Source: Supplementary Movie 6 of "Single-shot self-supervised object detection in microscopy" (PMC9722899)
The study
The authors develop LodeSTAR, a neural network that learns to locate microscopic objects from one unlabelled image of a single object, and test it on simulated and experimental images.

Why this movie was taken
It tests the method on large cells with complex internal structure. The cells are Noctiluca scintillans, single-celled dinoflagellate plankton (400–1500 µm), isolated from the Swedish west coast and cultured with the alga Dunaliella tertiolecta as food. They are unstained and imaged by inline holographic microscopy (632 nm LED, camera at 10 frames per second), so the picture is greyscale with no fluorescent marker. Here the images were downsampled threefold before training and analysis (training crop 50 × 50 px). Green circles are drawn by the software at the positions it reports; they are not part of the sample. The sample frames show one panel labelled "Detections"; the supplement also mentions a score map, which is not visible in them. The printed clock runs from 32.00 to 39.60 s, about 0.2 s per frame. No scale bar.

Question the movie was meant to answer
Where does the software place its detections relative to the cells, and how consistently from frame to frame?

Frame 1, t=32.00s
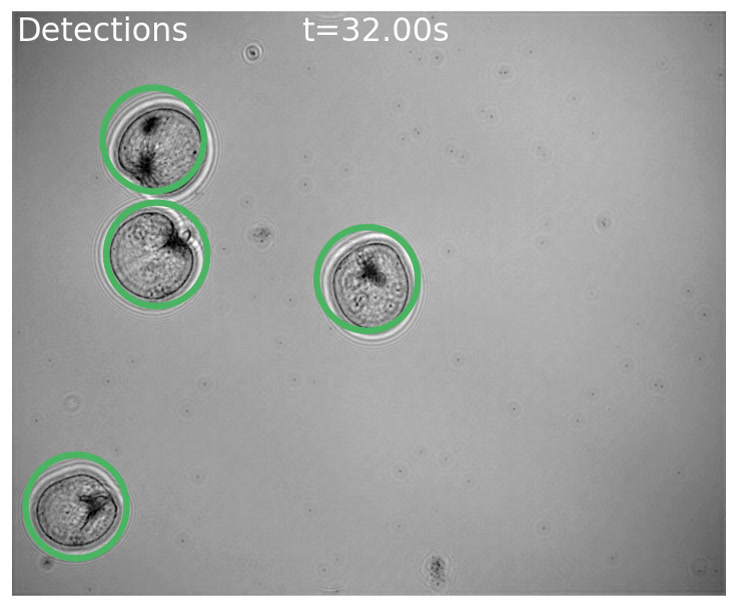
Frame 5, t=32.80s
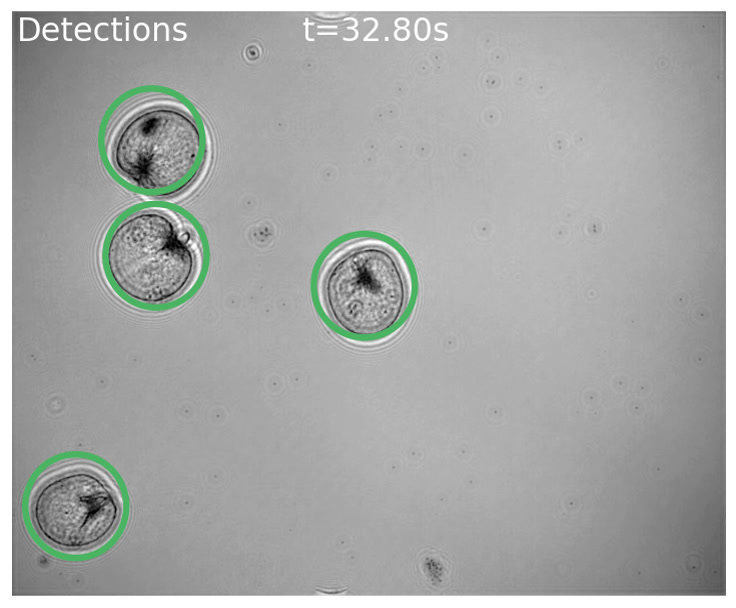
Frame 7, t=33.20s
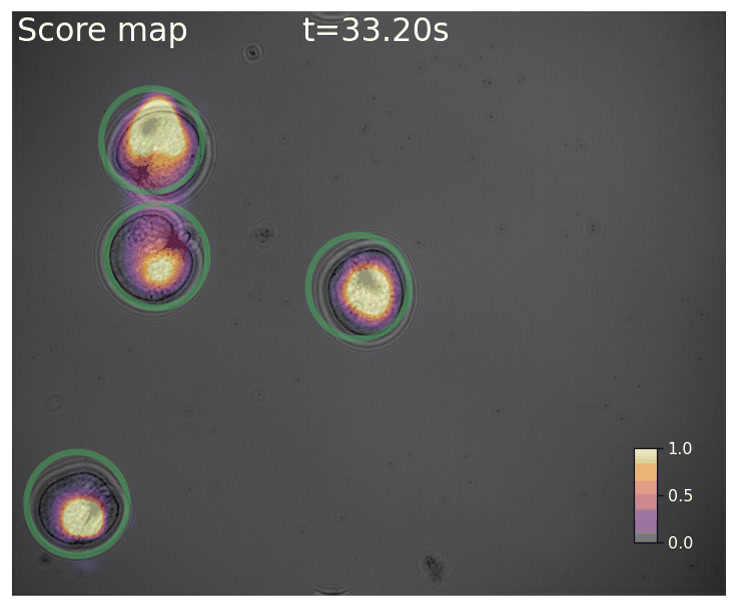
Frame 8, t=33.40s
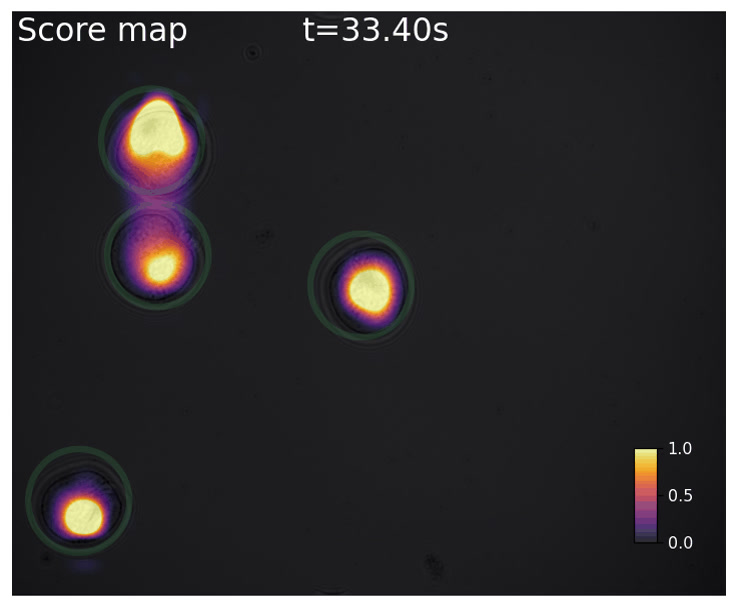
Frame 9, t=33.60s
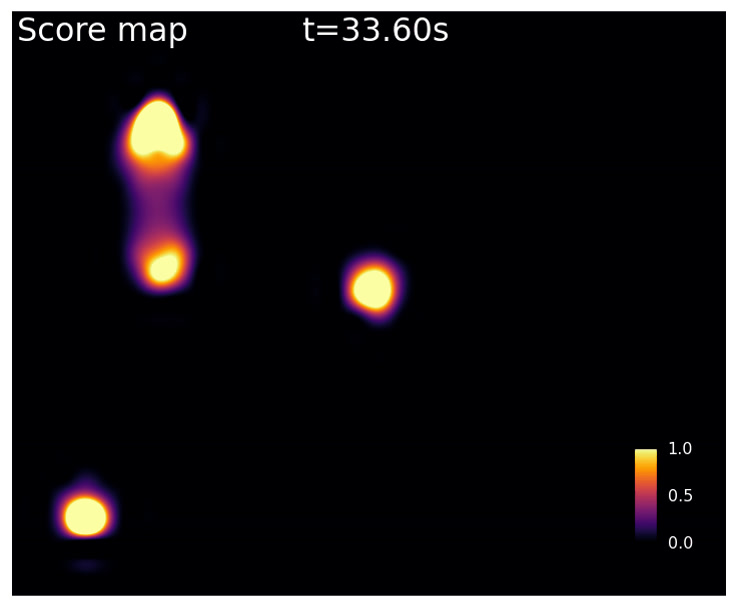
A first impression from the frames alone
A filament long enough for a tentacle moves almost too fast for one. Frames: a filament about a third of a cell diameter long unfolds and refolds within 0.8 s at the start. It extends again at 38.60-38.80 s, is curled at 39.00 s, is out at 39.20-39.40 s and is folded by 39.60 s, while the cell outline stays still. Established: Noctiluca has a long tentacle, usually described as moving slowly, and a much shorter reduced flagellum. Inference: with the background's minimum cell size (400 µm) the filament exceeds about 130 µm, which fits the tentacle, yet it folds within one 0.2 s step, which fits a flagellum better. Either a tentacle makes fast, repeated flexions with no prey in contact, or different structures, or a projected out-of-plane motion, are being read as one filament. The 0.2 s sampling may hide a faster beat.

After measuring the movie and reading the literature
A plankton cell's thin arm moves surprisingly fast
In two of four sea-sparkle (Noctiluca) cells, a thin appendage up to about a third of a cell long changes position between most frames 0.2 s apart; it looks too dark to be a bare flagellum, so it may be the feeding tentacle, but the movie cannot settle which.

Noctiluca carries two movable appendages beside its mouth: a feeding tentacle and a much smaller flagellum (established knowledge). The first reader saw a filament on the isolated bottom-left cell that seemed long enough for the first and fast enough for the second.

The decisive test, fast imaging of raw holograms with a scale bar, cannot be run here, so what follows shows motion and only infers identity.

The motion is real, in 2 of 4 cells of one recording. Movies 5 and 6 are that same recording under different overlays, so I merged them to remove the marks and registered each cell. In the bottom-left cell a line rooted in a dark hook is out in frames 2-3, curled in 4, absent in 5, out in 34-35 and 37-38, bent in 36 and gone in 39. It is 20-27 px long in a 79 px cell in six well-traced frames. Change is several times larger there than elsewhere in the cell in eight of nine frame pairs; the ninth is poorly registered. The right-hand cell, not named by the first reader, is quiet in frames 2-4 and active late, though its tip barely moved in one of six late steps. The two paired cells show little or nothing beyond one weak event at a coil.

Which appendage? Width does not help: the line is no wider than the cell outline, so it is unresolved. Darkness does help. The line is 38-63% below its surroundings, whereas a simulated 0.25-0.5 um flagellum gives 4% at most. That favours a thicker appendage, probably the tentacle. Against this, a sheathed 1 um flagellum would need only a two- to fourfold display stretch, and the coil on the third cell is darker, hardly moves and looks more like a tentacle. I put the tentacle at 55% and the flagellum at 33%. Refocusing found no hidden filament in three frames where it was missing, so focus change alone is unlikely.

The clock is only weakly checked: 5 of 21 linked specks move over 8 px per frame late, 0 of 10 move over 6 px early. If the fast ones are food algae, the clock is about right or understates the interval.

The source paper does not mention the motion in text, Fig. 3, review file or captions. The nearest paper opened, PMC9802342, describes such appendages but gives no Noctiluca speed in the passages read. Tentacle flexion is textbook; what may be new is only a coarse lower speed bound in two cells. Interest is low to moderate.

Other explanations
Reduced flagellum beating, about 33%. For: fast irregular position changes at 0.2 s sampling, smooth hooked shape in R, unresolved width, still coil on M as a better tentacle candidate. Against: predicted contrast is at least tenfold too low for 0.5 um or thinner, but only 2-4 fold for a sheathed 1 um one; 100 um or more is long (memory).

Two structures, thick hook = tentacle and thin line = flagellum, about 9%. For: the hook stays while the line swings in 34-38. Against: both vanish in 39 and look continuous.

Out-of-plane motion or focus change alone, about 2%. Refocusing finds no hidden copy, but it used 8-bit processed frames, so it is a limited test. Tilt probably contributes to apparent length.

Codec, overlay or registration artefact, or passing debris, about 1%: seen in both renderings, local to the appendage, rooted at the same place 6 s apart, little or nothing in 2 control cells.

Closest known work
Nearest opened: PMC9802342 (passages), Noctilucales morphology with supplementary videos (not viewed). Same: live tentacles and flagella in this order, including a thread-like trailing flagellum in Kofoidinium and a slow-beating reduced transverse flagellum in Spatulodinium. Differs: the passages give no Noctiluca appendage speed. What is left as new is only a coarse lower bound on appendage speed in 2 cells.

PMC9625084 (passages): microplankton inline holography; no Noctiluca appendage found.
PMC5548927 (passages) and PMC9723592 (passages): Noctiluca nutrition and blooms; no tentacle kinetics in the passages returned.

Ten searches found no kinetics paper. Older physiology of Noctiluca tentacle flexion is remembered but not reachable here, and may already cover this.

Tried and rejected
Independent replication in Movie 5: same recording. BL traces in 33 and 36: wrong paths. Width as evidence for a tentacle: dropped, because the filament is no wider than the cell outline. My first outline-width measure failed and was replaced in a check. "R takes a new position in every frame": withdrawn, tip moved only 1.0 px in 34-35. Dust sharpness against refocus: uninformative. First registration script failed. Clock check from specks: kept but weak, 5 of 21 and 0 of 10 fast tracks. No beat frequency: at most 7 consecutive frames.

